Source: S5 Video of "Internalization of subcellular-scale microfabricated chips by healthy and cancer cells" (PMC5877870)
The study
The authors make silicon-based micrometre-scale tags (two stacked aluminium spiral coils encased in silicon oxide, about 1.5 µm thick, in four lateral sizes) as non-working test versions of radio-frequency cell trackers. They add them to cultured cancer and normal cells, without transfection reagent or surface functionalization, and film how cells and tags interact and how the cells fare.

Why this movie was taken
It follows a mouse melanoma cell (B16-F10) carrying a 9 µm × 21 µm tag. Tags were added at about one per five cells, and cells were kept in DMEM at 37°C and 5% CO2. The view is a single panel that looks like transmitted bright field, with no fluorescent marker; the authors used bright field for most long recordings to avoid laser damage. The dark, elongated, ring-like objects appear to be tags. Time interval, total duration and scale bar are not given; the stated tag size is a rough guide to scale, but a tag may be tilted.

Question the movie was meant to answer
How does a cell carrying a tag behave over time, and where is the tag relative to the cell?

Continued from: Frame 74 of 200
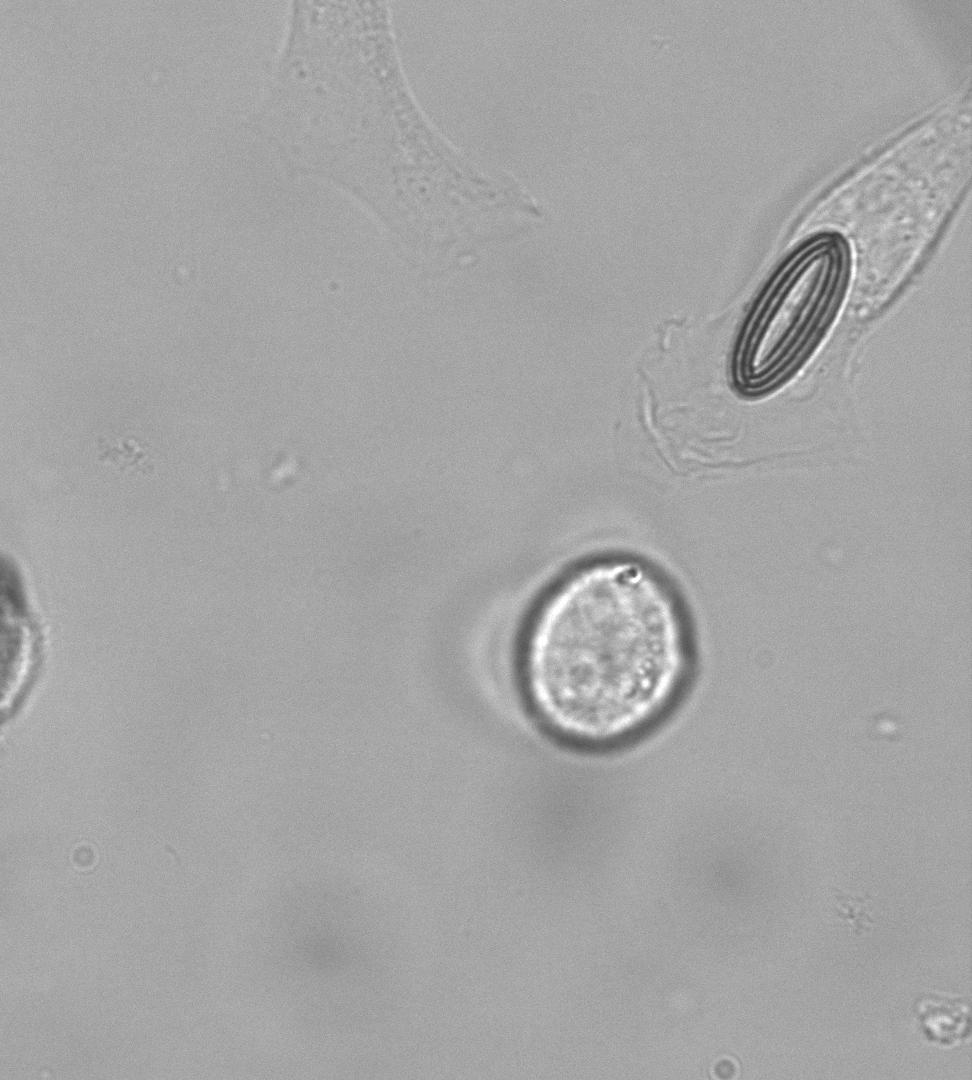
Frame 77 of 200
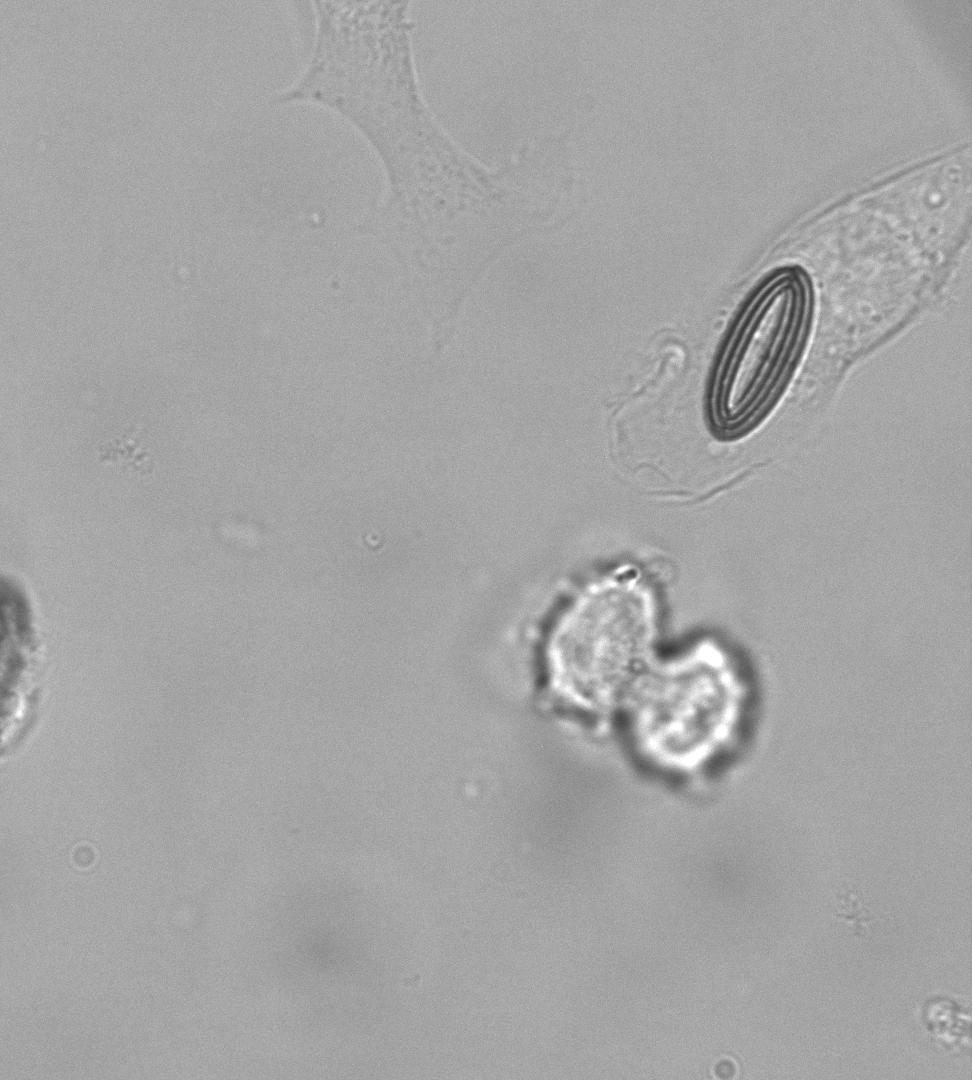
The neighbour is now dividing, which settles its rounding as mitotic rather than stress-related detachment. It stays round at first, then elongates and indents on the side facing the carrier; the furrow next deepens from both sides, leaving two lobes joined by a neck. An RhoA-driven actomyosin ring probably constricts this equator after chromosome separation, though no chromosomes are resolved. Small bulges along its surface fit the blebbing that in other dividing cells relieves cortical pressure. The cleavage is not yet complete, and because this cell carries no visible tag, it shows only that conditions here support division.

The carrier holds its new polarity. Its lamella advances only slightly, while the ruffles constantly remodel, and the granular body follows with a softer outline, so it is probably flattening. The tag moves with it about 0.3 of its length (roughly 6 µm), turning under 10° and keeping its place between body and lamella. Internalisation remains unproven.

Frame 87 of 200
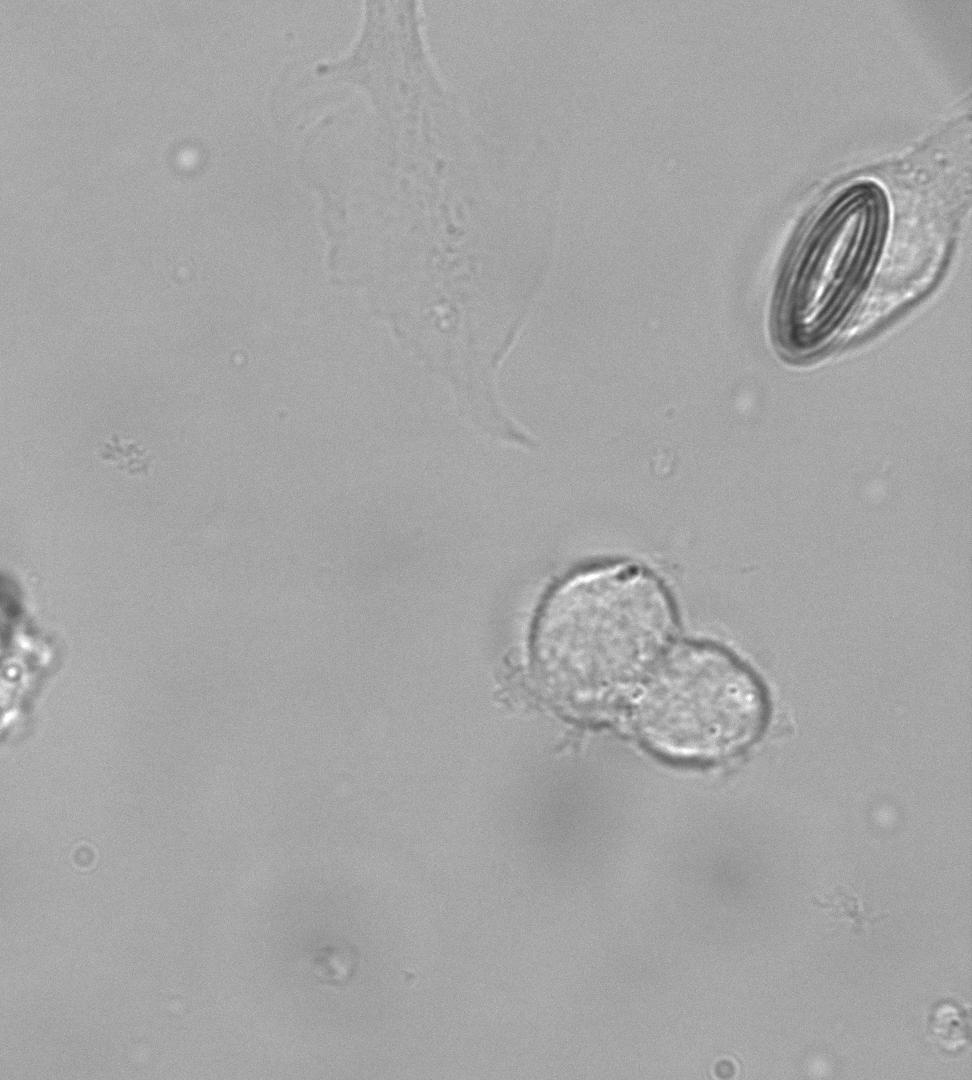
The carrier reverses polarity yet again, abandoning the lamella beyond its tag. That sheet ruffles, narrows to a frayed tail and is then lost as the body recoils to a blunt, bright-edged end. Protrusion there probably failed while adhesions still held, until they released under actomyosin tension. The opposite end is mostly out of view, so whether a new front pulls there is unknown.

The tag first creeps toward the dividing neighbour, turning about 25° to align with the stretched cell. In the recoil it jumps back about 0.7 of its length (roughly 15 µm), swings back by a similar angle and blurs at one end, so it has probably tilted again. A smooth cell outline now wraps its rear end, favouring engulfment without proving it.

The neighbour's furrow closes further; its daughters lose their blebs, round up, then press together and extend short protrusions, probably beginning to re-spread. Abscission is not resolved. A more distant, untagged cell thins its process, then fans it out again, so such switching is not unique to the carrier.

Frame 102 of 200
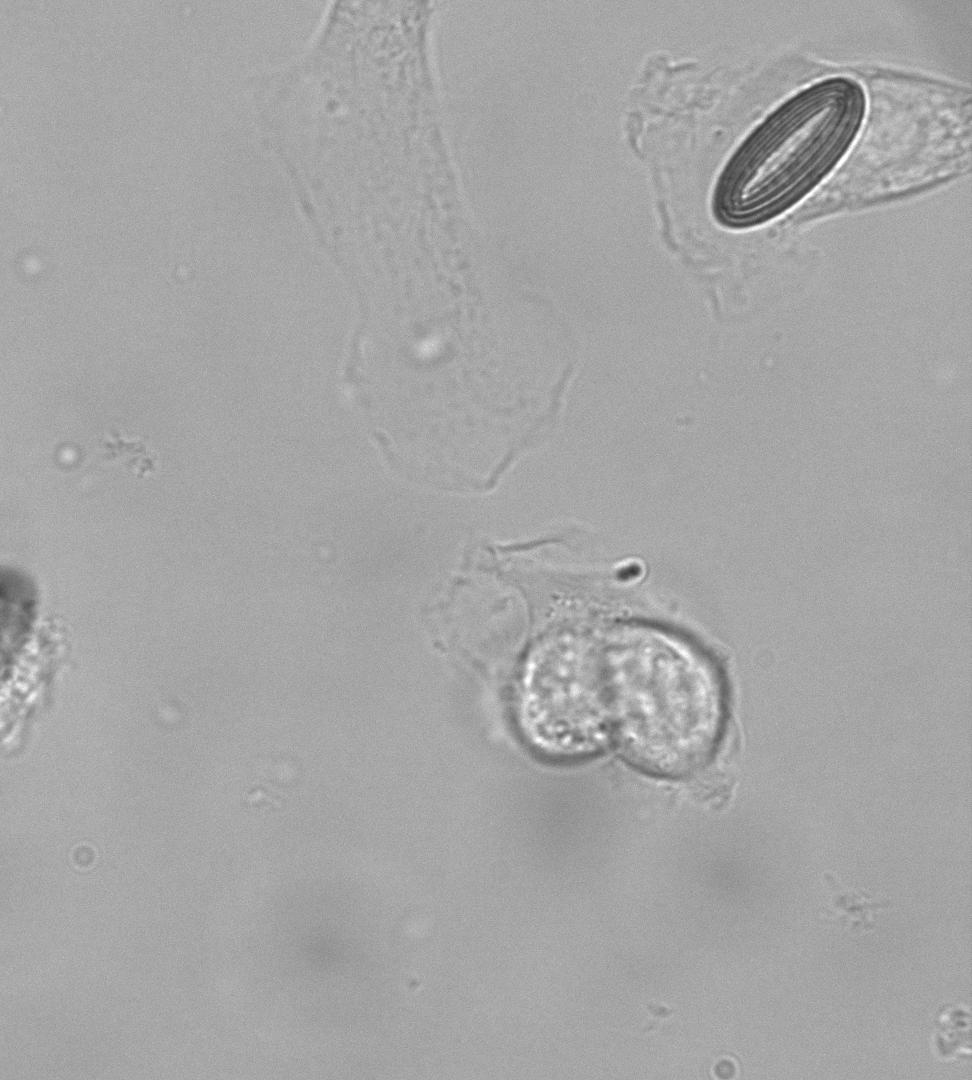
The carrier rebuilds a front at the end that had just recoiled, so the last retraction did not establish a lasting reversal. While the body still withdraws, thin protrusions emerge around the tag, then become a small ruffled fan and finally a broad lamella. Renewed actin assembly and adhesion probably drive this spreading; the granular body behind is drawn into a taper.

The tag first withdraws about 0.8 of its length (roughly 17 µm), turning 35–40°, then follows the new front for about 0.55 lengths (11–12 µm), swinging back 15–20°. It leads between body and lamella, sharply focused along its length as the cell flattens. Cytoplasm beyond both sides fits engulfment but does not prove it.

The daughters extend protrusions, partly re-round, and one spreads a broad sheet, exposing the stationary dark particle. The pair rotates until side by side, probably pulled by unequal traction; abscission remains unresolved. The distant untagged cell converts its narrow tail into a ruffling lamella, so rapid repolarisation is not peculiar to tag carriage.

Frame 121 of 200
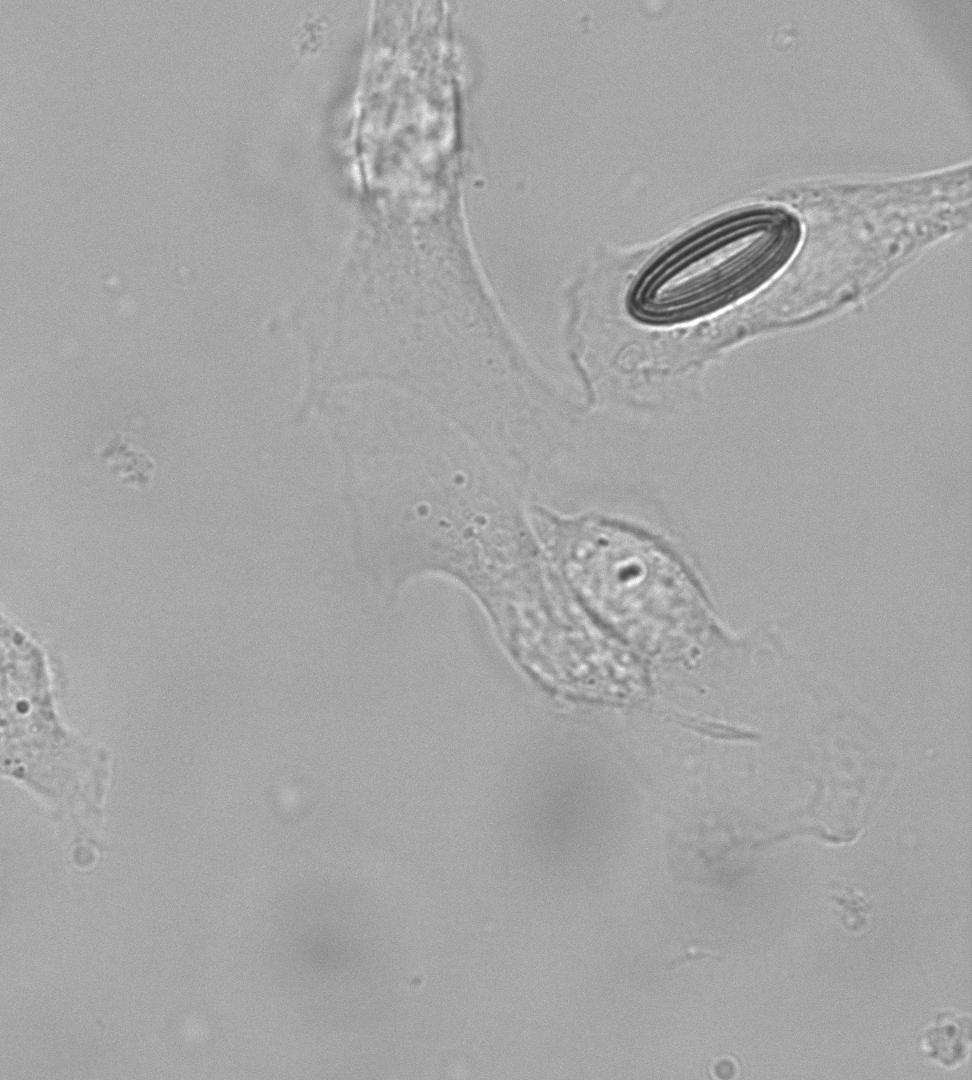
The carrier keeps its polarity and moves on toward its neighbours behind a constantly rebuilt front. Its lamella first fans out with ruffles, then loses its outer corners and narrows, and finally re-forms as a compact ruffling edge close to the distant cell's sheet. Actin assembly probably shifts along the front without a full reversal. Round vesicles gather beside the tag beneath the former ruffles; they may be macropinosomes, but their origin is not seen.

The tag creeps, then moves faster at the end, for about 0.7 lengths in all (roughly 15 µm). It turns about 40° as the lamella reshapes, then swings back nearly 25°, staying sharp between body and front.

The daughters complete post-mitotic re-spreading out of step: one flattens while the other stays round, then both elongate with broad sheets in opposite directions. One now overlies the stationary particle. Abscission remains unresolved. The distant cell's body follows its lamella, overlain by a lumpy, out-of-focus mass that overhangs its margin and is probably a separate rounded or dying cell. The lamella's sides become concave as it meets or overlaps a daughter's sheet. Where the second tag leaves view at the field's edge, a granular cell spreads in, so that tag may also have had a host.

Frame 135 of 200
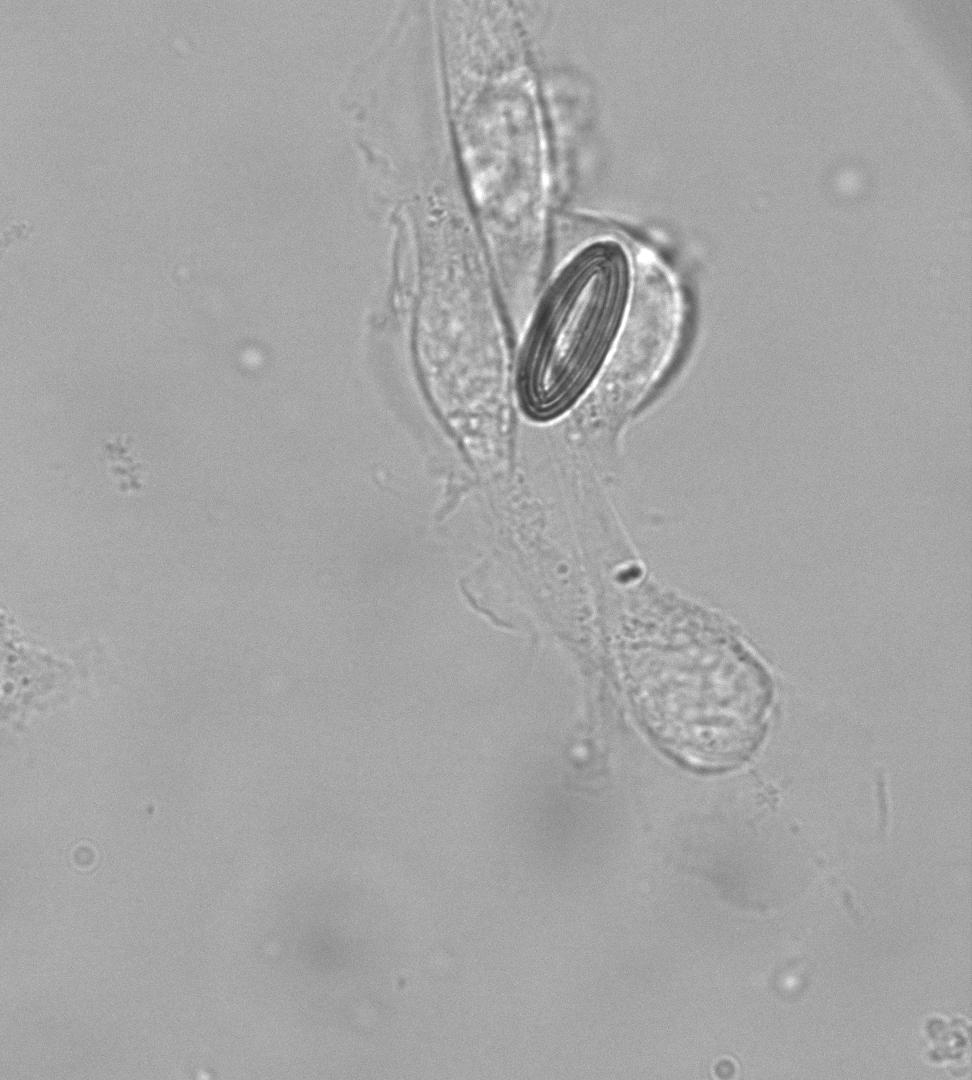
The carrier reaches the elongated cell ahead and loses its ruffled lamella, then pulls up its rear. Contact probably damps actin protrusion locally, though overlapping sheets could hide a thin front. Its rear briefly broadens into two corners, narrows to a taper, then recoils quickly into a compact body with a thick, refractive edge, as expected when adhesions yield to actomyosin tension.

The tag creeps until this recoil, which gives about half of its 0.8-length net travel (roughly 17 µm) and most of its 35–40° turn. It still leads, now pressed beside the other cell. The carrier's outline arches over one end of it, again favouring engulfment without proving it.

The cell ahead narrows its broad sheet into a slender process, and the lumpy mass over it now bulges out beside it, confirming that the mass is a separate body. The daughters part: one migrates along this process, while the other ruffles away from it, then loses its front and becomes teardrop-shaped, leaving probable retraction fibres. Overlapping thin cytoplasm between them still hides whether abscission is complete. The small dark particle stays put, uncovered.

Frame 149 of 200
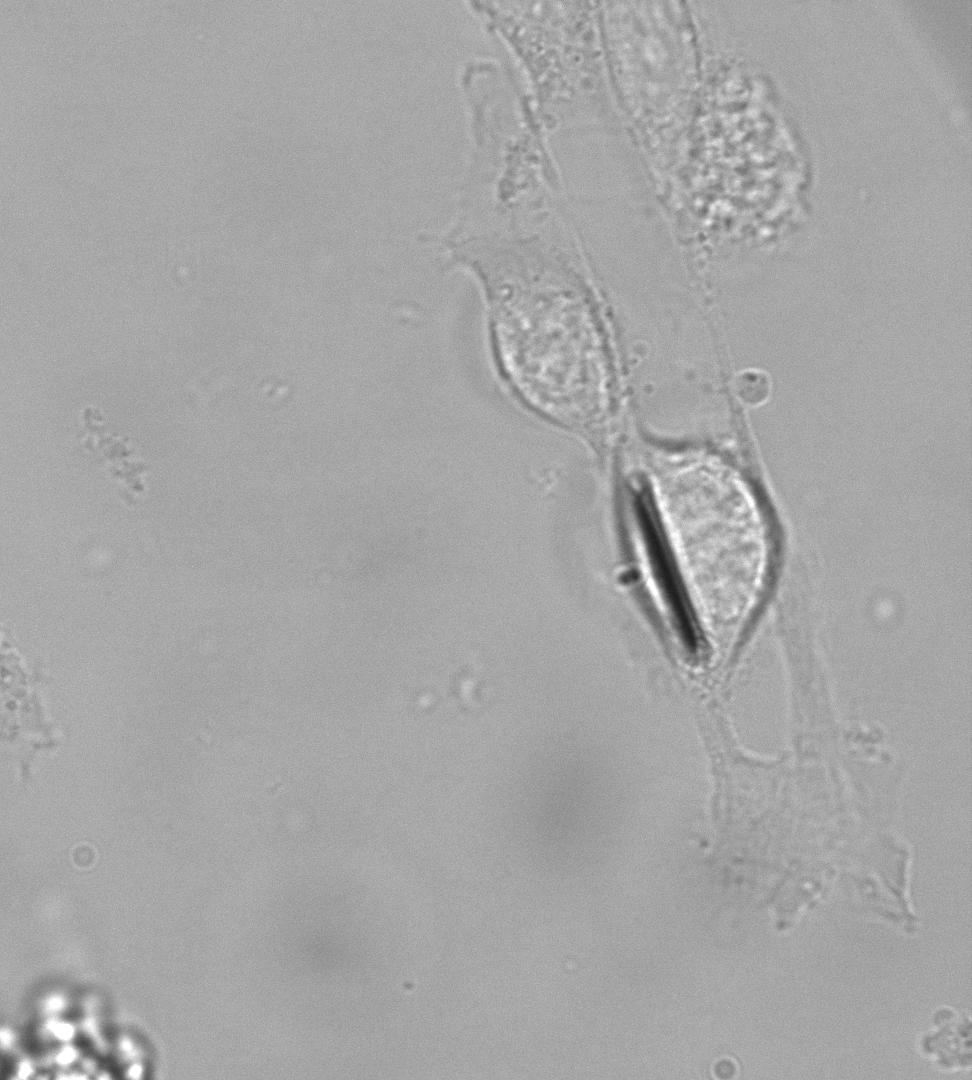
The carrier reverses away from the cell ahead and squeezes past the returning daughter. Its compact body first holds nearly still, then accelerates along a granular process leading into a thin, ruffled sheet. Actin assembly and traction there probably pull it, though the neighbour's long process overlaps the sheet, so ownership is uncertain.

The tag travels about 1.3 lengths (roughly 28 µm), mostly late, passing the stationary particle. It turns about 40° and rolls nearly onto its edge as the body rounds and the daughter slides by; cortical tension, crowding or both may drive this. Cell outline now runs along both flanks and something holds a 9 µm-wide plate upright, which strengthens the case for engulfment without optical sections to prove it.

The teardrop daughter also reverses: its body crosses the particle, rounds beside the tag, then elongates behind a new ruffling front toward its sister, which has moved farther off. Carrier and untagged daughter thus change direction alike, so the tag does not prevent squeezing past a neighbour.

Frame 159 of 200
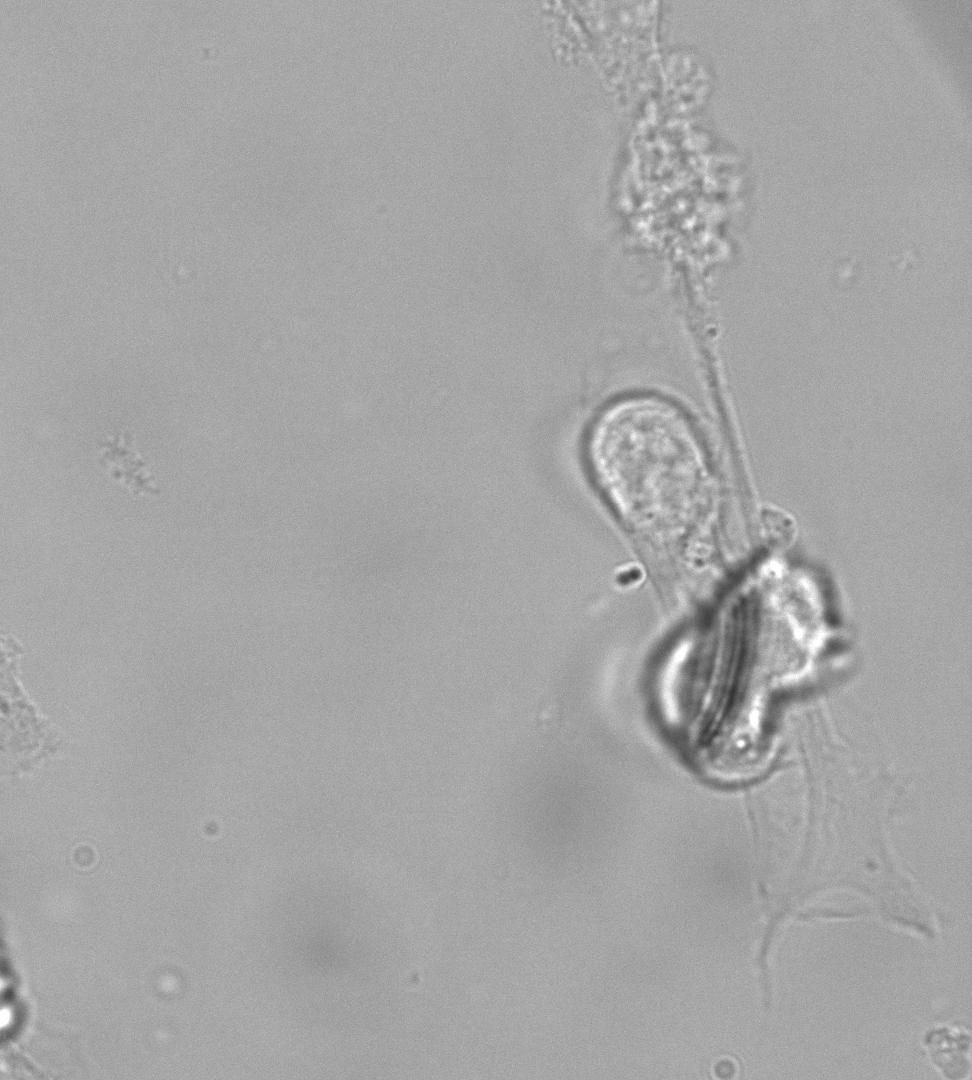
The carrier has probably entered mitosis and begun to cleave. Its body first moves a little further, then nearly stops, losing its granular process and rounding into a smooth body with a thickening refractive rim. It then abruptly becomes lobed, with a deep indentation on one side and small surface bulges. This resembles the neighbour's earlier furrowing and suggests cortical contraction with blebbing. Without visible chromosomes or two separated daughters, death-related blebbing remains possible.

The tag moves about 0.6 lengths (roughly 13 µm), mostly early. It rolls to show more of its face during rounding, then turns about 40° as the lobes form. It now lies across or beside the narrowed region, enclosed by the shared outline, which strengthens the case for engulfment; which lobe will keep it is unclear.

The thin sheet ahead survives the carrier's rounding and stays linked to the neighbour's long process, so it was probably the neighbour's rather than the carrier's front. The untagged daughter reverses again: its old front tapers, then recoils as its body advances toward the carrier.

